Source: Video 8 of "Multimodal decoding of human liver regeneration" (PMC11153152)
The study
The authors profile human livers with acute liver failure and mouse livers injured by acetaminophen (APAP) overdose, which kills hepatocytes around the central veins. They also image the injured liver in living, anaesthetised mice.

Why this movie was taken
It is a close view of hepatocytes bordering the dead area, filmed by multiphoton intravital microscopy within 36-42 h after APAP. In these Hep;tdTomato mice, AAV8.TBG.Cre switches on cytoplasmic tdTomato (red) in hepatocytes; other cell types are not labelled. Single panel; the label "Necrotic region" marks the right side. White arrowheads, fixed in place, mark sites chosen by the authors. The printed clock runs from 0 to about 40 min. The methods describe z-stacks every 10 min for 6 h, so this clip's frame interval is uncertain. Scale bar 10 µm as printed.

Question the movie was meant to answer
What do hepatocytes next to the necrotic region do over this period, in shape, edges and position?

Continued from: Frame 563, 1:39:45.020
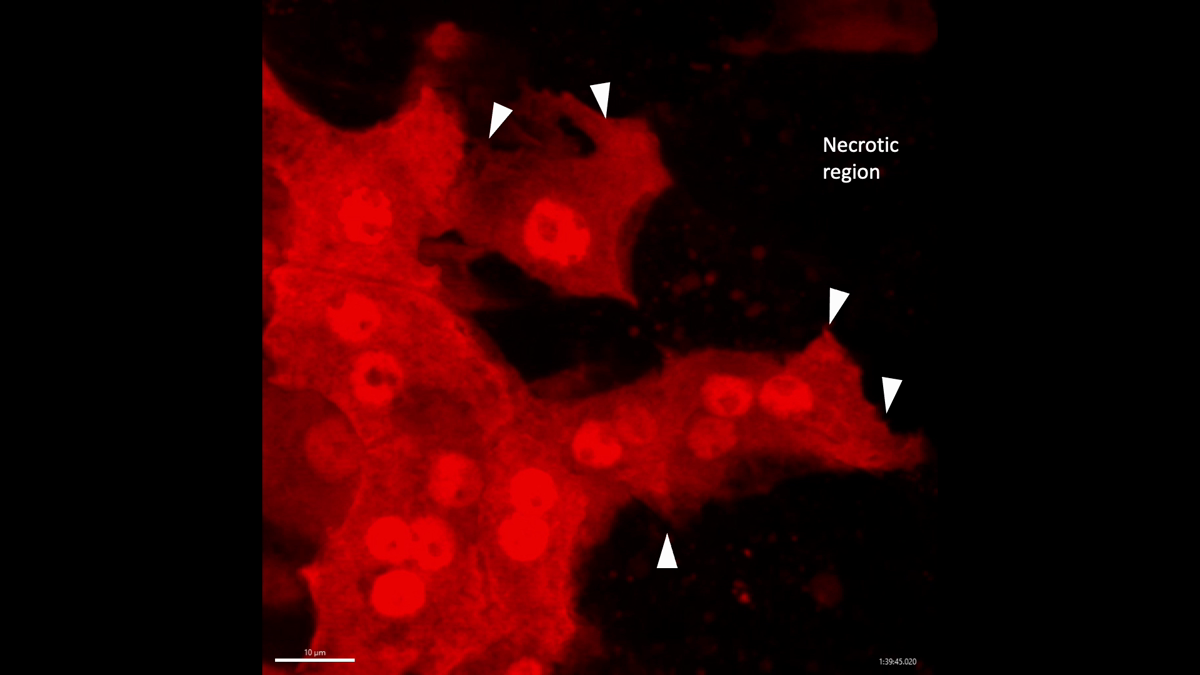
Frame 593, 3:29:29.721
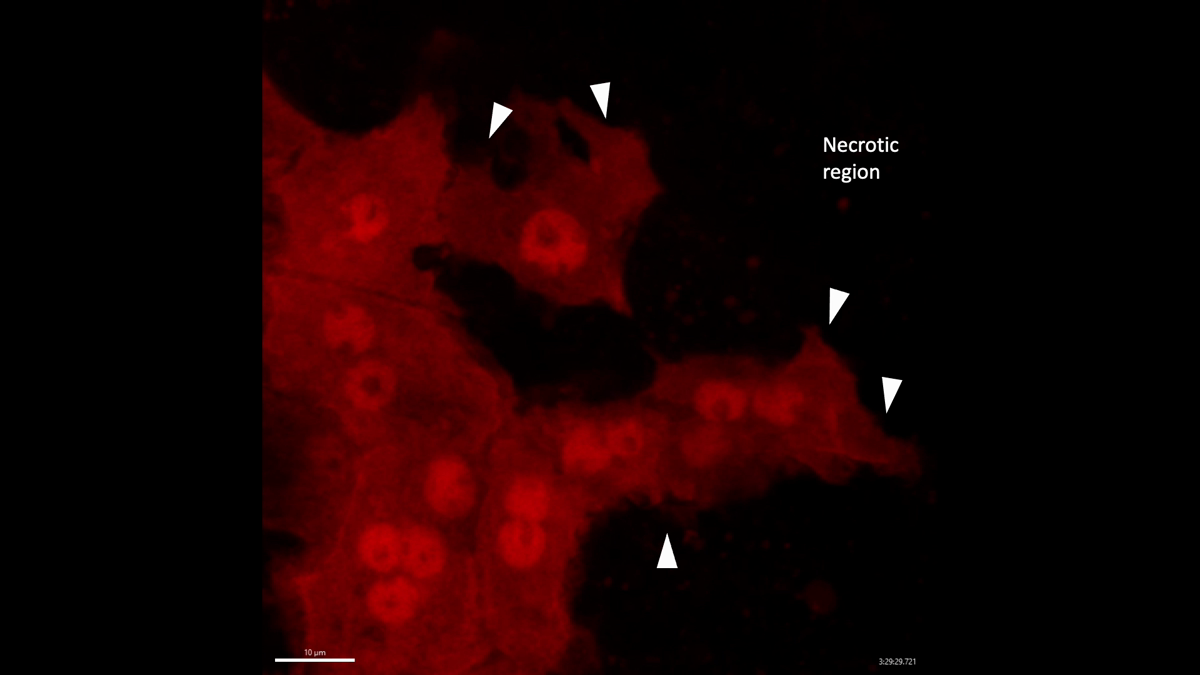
The leading hepatocytes again hold their border, and this replay mainly shows how the cells supporting it are layered. The hepatocyte behind the arm that stood out as dim at 1:40 regains a sharp nucleolus by 2:20, and by 2:40-3:00 its cytoplasm nearly matches its neighbours', before its nucleus fades again by 3:29. Its tdTomato therefore looks comparable, which supports my reading that its dimness was depth, although uneven bleaching could help level the signal. That reversible fading differs from the hepatocyte across the wound, which falls to background in one step between 3:10 and 3:20, with neighbouring debris unchanged, as membrane rupture would cause.

Within the arm, the fainter of two adjoining nuclei gains a clear nucleolus and equals its partner by 3:29, while a third nucleus nearer the tip fades. Nuclei at different depths best explain this exchange; the adjoining two could belong to one binucleate cell. The tip and its spike keep their positions relative to the nearest nuclei. At 3:29 a fine bright line borders a thin fringe below the tip, possibly a folded edge or overlapping sheet, but it coincides with the focal step.

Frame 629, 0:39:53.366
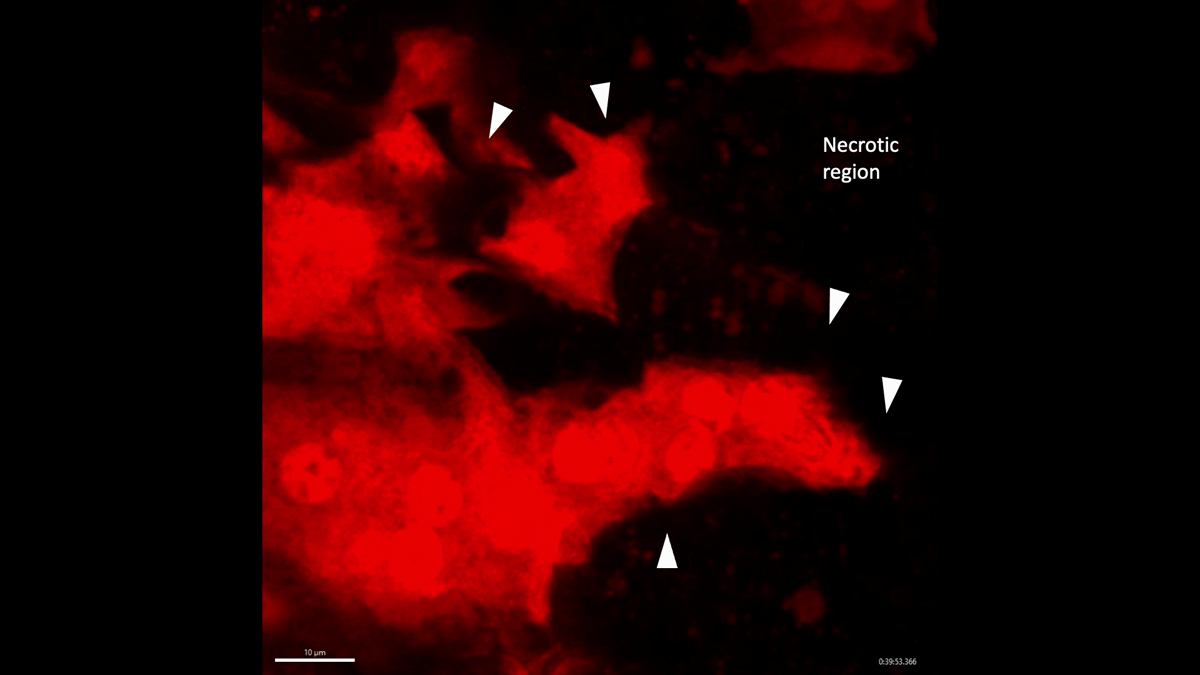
The leading hepatocytes are reworking the arm's outer end during the early period, after the clock restarts from the familiar held border. At 0:00 the front carries several teeth about 1-2 µm long; most are lost by 0:39 as the edge becomes blunter. They could be small actin-driven protrusions merging into a broader front, or ragged tissue leaving the imaged plane. Fine curved streaks run through the cytoplasm near the tip by 0:39, perhaps actin bundles or membrane folds that exclude tdTomato; no marker separates these.

Compared with 0:39, the arm at 3:29 has an upper corner spike reaching about 6 µm farther, although the two nuclei beneath it and a round piece of debris differ by only 1-2 µm. The tip lies about 4 µm farther along, of which perhaps 2.5 µm exceeds shared movement. The spike is therefore the stronger sign of protrusion, though depth could still contribute. The hepatocyte across the wound is present again only because the recording has restarted.

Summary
Acetaminophen kills the hepatocytes around central veins, and surviving hepatocytes border the dead area. Here, the survivors on the near border keep their tdTomato and stay joined behind an irregular front, while a separate hepatocyte across the wound is probably lost. The printed clock shows one 4:39 recording, sampled about every 10 minutes and replayed many times.

By 1:40 the arm's tip lies about 12 µm farther out, but much of that is tissue displacement and changing depth. Between 0:39 and 4:39, its tip gains about 4 µm while nearby nuclei and debris shift about 1 µm, leaving roughly 3 µm of extension. Its corner spike grows about 6 µm, mostly by 1:40. The front then holds while the margin between spike and tip draws back about 3 µm and partly refills, the tip frays and re-forms, and the flank lobe collapses after about 3:20. The upper hepatocyte comes into view together with nuclei across the field, and everything jumps about 2 µm between 1:00 and 1:10, so its apparent spreading was largely optical. Between 3:10 and 3:20 the hepatocyte across the wound falls to background and does not return. No division is visible, and the wound stays open.

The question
The movie answers partly. Border hepatocytes are irregular, with arms, spikes and inward-curved margins rather than compact polygons. Their edges are remodelled: the corner spike is blunt at 0:39 and sharp at 1:39, 3:29 and 4:39, while the flank lobe present from 1:40 becomes a ragged fringe by 3:29. The arm gains a few micrometres, mainly before 1:40, then holds; nuclei show little advance beyond shared movement. This favours local extension from an anchored tissue over whole-cell migration. Frames at 0:00 and 0:39 differ too much in depth from later ones to give a firm speed, and the reporter cannot show the mechanism. The replays add no independent evidence.

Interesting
1. The hepatocyte across the wound loses more than 90% of its tdTomato within ten minutes, while the front cells and the debris between stay sharp. A bright body beside it from 1:50 disappears by the same time. Membrane rupture fits best, so hepatocytes may still be dying while others extend. I am confident of the loss and moderately of lysis; the cell might have left the plane alone. A dye that enters ruptured cells, with full z-stacks, would test it.

2. The upper hepatocyte keeps an inward arc between two corners about 15-16 µm apart from 0:39 to 4:39. Cortical tension balanced by adhesions could hold it, whereas the arm's tip keeps turning over. I am confident of the shape but not the cause. Laser cutting of the arc, with actin and myosin reporters, would test it.

3. A rounded dark bay, 4-5 µm wide, indents that cell's upper margin from about 2:40 and is filled by about 4:00, while a second, wider bay opens nearer its neighbour. Unlabelled phagocytes may be pressing in and moving on; a vacuole or focal change could look similar. Confidence is low. Macrophage and endothelial reporters in full z-stacks would tell.

